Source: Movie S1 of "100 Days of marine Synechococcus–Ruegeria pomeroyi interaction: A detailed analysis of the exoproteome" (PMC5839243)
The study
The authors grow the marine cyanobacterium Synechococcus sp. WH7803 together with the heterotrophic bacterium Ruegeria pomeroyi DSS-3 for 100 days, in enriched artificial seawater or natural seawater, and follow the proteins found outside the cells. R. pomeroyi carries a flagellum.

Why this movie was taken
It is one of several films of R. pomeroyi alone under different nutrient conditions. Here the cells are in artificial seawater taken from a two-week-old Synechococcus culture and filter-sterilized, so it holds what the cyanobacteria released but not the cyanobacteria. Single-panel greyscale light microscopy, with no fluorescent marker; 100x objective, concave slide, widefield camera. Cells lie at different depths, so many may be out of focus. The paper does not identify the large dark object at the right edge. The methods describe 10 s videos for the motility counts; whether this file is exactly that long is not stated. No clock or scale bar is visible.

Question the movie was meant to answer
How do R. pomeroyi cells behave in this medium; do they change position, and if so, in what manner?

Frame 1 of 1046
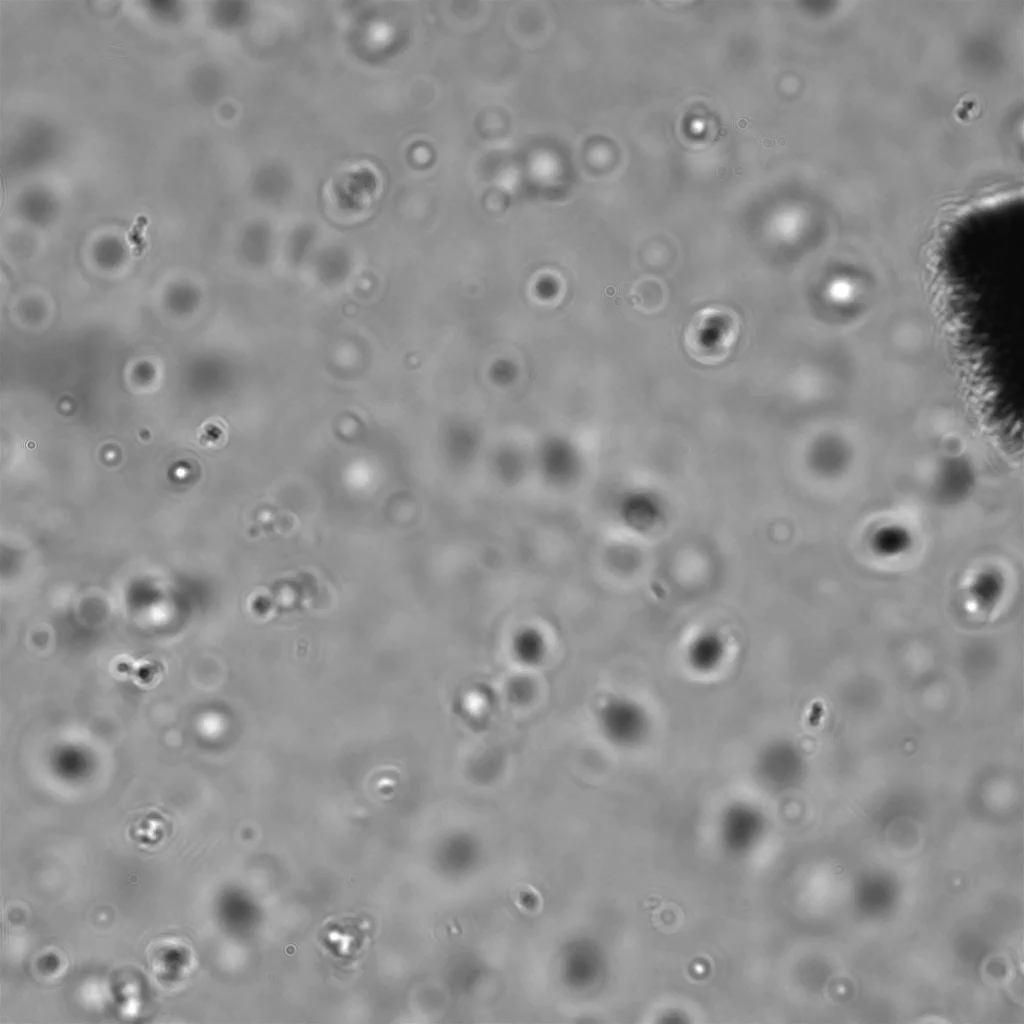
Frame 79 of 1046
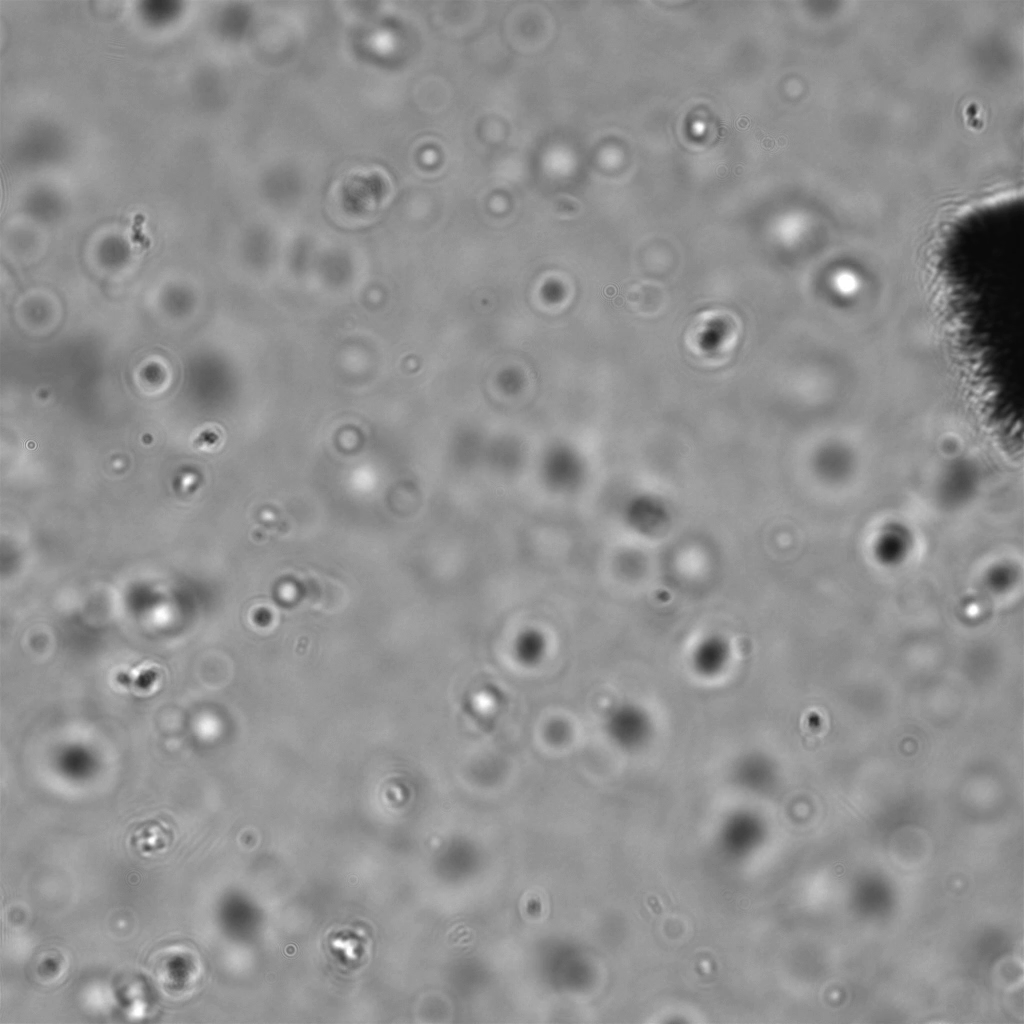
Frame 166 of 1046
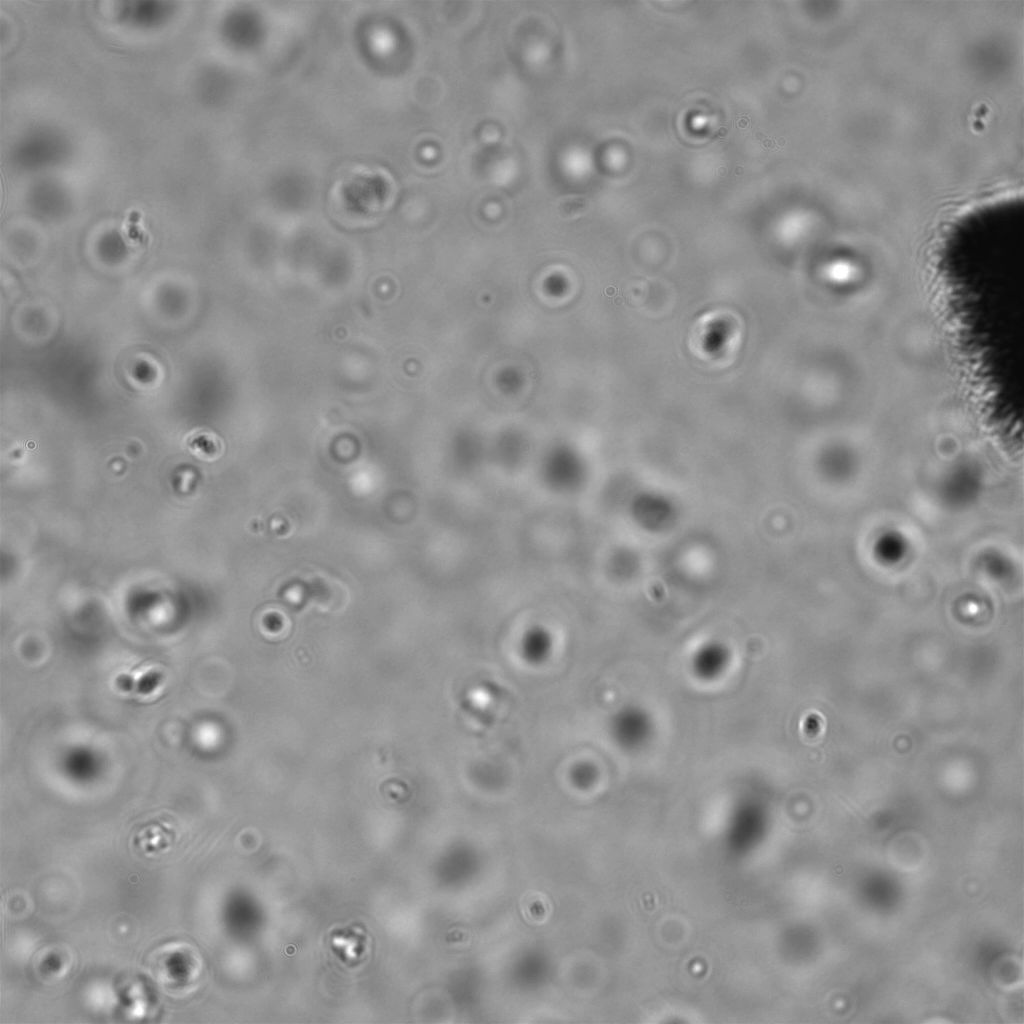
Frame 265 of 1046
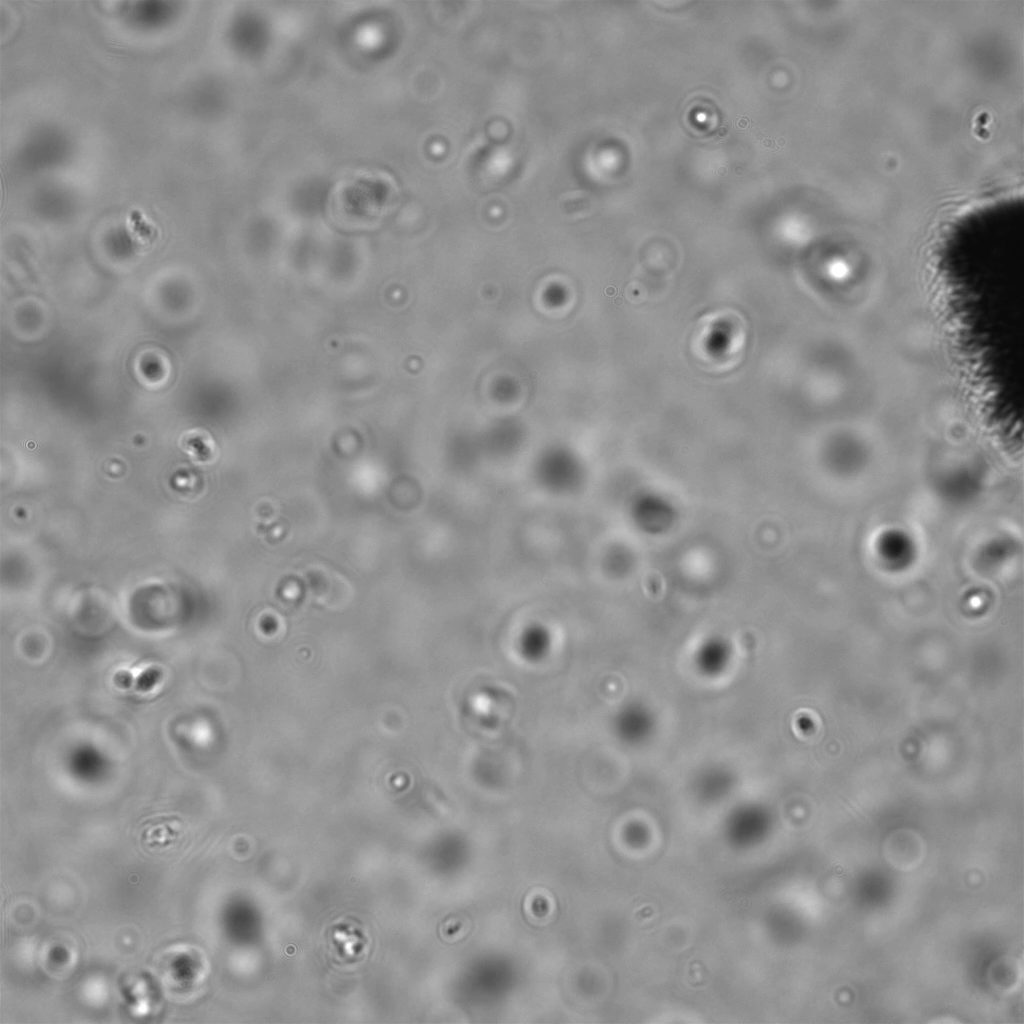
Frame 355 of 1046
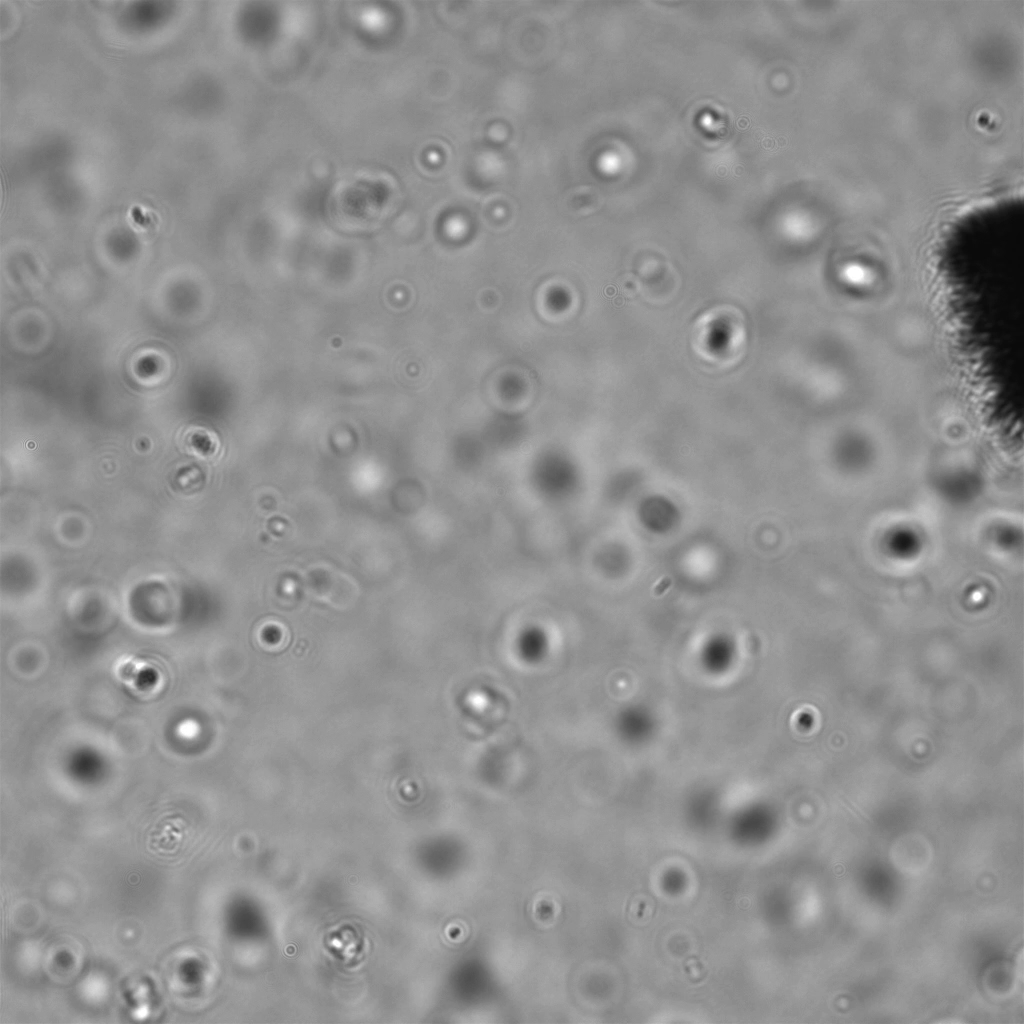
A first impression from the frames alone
An untracked deep cell makes a slow, nearly straight trip, seems to pause by one cell, and ends beside another. The notes do not follow this body. In the close-ups it moves up and inward through most of the movie, against the shared creep of its neighbours. By eye its pace is about a third of the two-lobed swimmer's. It seems to slow while overlying the two-lobed bystander (about 706-799) and moves on (about 799-947). It then shows almost no net travel at 947-1036, where it overlaps a small ring beside the dark rounded cell. Persistence against the drift suggests slow propulsion. The stop could be docking, a stalled motor, or chance overlap in projection. If it is a stop, swimmers in this medium switch between running and parking, perhaps at other cells that leak solutes. Identity is least certain between about 267 and 385, where the blur is faint.

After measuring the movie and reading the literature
Slow deep swimmer, but no stop shown
One out-of-focus body (1 of 1 followed) travels slowly and almost straight against the drift of its neighbours, probably by swimming, but its apparent pauses beside other cells are no larger than the random jostling of non-swimming cells, so nothing beyond the motility already reported for this medium is shown.

Two things could not be tested, and they limit every conclusion: the film has no depth information, so contact between cells is unknown, and only one body with two candidate encounters is available.

Ruegeria pomeroyi swims with a flagellum, and the authors report that seawater conditioned by Synechococcus makes it motile while carbon-free seawater leaves only Brownian motion. The question was whether one deep, blurred body swims slowly and parks beside other cells.

The journey is real for this 1 body. In 88 consecutive camera images I followed a single blur, with no competing peak closer than 22 pixels. It covered 253 pixels while straying at most 11 from a straight line. Neighbours creep right; it goes left and up, 277 pixels per 957 frames relative to the drift, against a median of 22. It is one of 3 such movers among 225 tracks, at about half the pace of the fastest. None of the 10 tracks within 110 pixels of its path moves with it. One track 209 pixels away does move strongly in the same direction, which leaves some room for flow, although a body beside that track goes the opposite way. In the carbon-free film 0 of 157 tracks come close; the matching pipeline does find this body in the main film. The peptone film is swept by flow and is not a fair test. Flagellar drive is an inference.

The pauses are not established. Beside the two-lobed cell the blur keeps 60% of its mean pace by peak tracking; one edge measure falls to a quarter, where the two images overlap. It slowed almost as much while 54 to 40 pixels away. Shuffled steps give slow spells this large about one time in seven. The test caught every implanted full stop but fewer than half of slow-downs to half speed. Passive blobs show the same shortfall in 36% of tests. Speed does trend lower nearer the two cells, r=0.43, but p=0.14, and steps within 45 pixels are no slower than the rest.

The ending is not a clear stop either. Over 935-1045 the trailing edge advances at about two thirds of mean speed, flattening in the last five or six images where the blur merges with a ring and the dark cell's halo.

Motor stops are known in Rhodobacter sphaeroides and pauses have been tracked in other bacteria in 3D. What remains is one correctly spotted slow swimmer, an instance of the motility the source reports (Figure 5). A mild slow-down near cells is not excluded, and one body cannot establish it.

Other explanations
(1) Run-and-park near cells: the 706-799 slow-down, the late flattening and the speed-distance trend (r=0.43) fit; p=0.14 for both tests, passive blobs match it in 36% of tests, and steps within 45 px are not slower (p=0.48). About 8%; a mild slow-down to half speed is not excluded.
(2) Local flow or settling at one depth: one strong co-directed track 209 px away fits, but 0 of 10 within 110 px do, and a bright body beside that track moves the opposite way, (820,885) to (826,979). Depths unmatched. About 12%.
(3) Several blurs joined: continuous track and kymograph argue against; below 2%.
(4) Image overlap biasing the centre: probably contributes at 659-799 and certainly after 957; complements the best explanation.
(5) Codec repeats: regular 5/6-file pattern, cannot make a pause lasting many images.

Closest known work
Nearest: PMC5839243 (source, opened): same strain, medium and movie; reports motility as present and counts motile cells; no trajectories. Left as new: only one body's path and relative pace, an instance of what it reports.
PMC9198570 (opened, passages): Rhodobacter sphaeroides swims smoothly with brief motor stops and speed changes; measured stops, which are not shown here.
PMC4659942 (opened, passages): 3D tracking of defocused bacteria; reversals, pauses and two run speeds in Pseudomonas putida; the method this case needs.
PMC9873259 (opened, passages): Sulfitobacter D7 raises flagellar genes and motility in algal conditioned media; population-level, no single-cell stops.

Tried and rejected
Two bodies joined into one (continuous track). Nearby counterflow (0 of 10; but one distant co-directed track). Reading the tracker's failure after frame 967 as a stop: the peak had merged with the neighbour's halo, so the trailing edge was used. A check returned nothing and was split into checks. Movie S3 as a positive control: spoiled by flow. Absolute speed: no scale bar, pixel binning unknown.

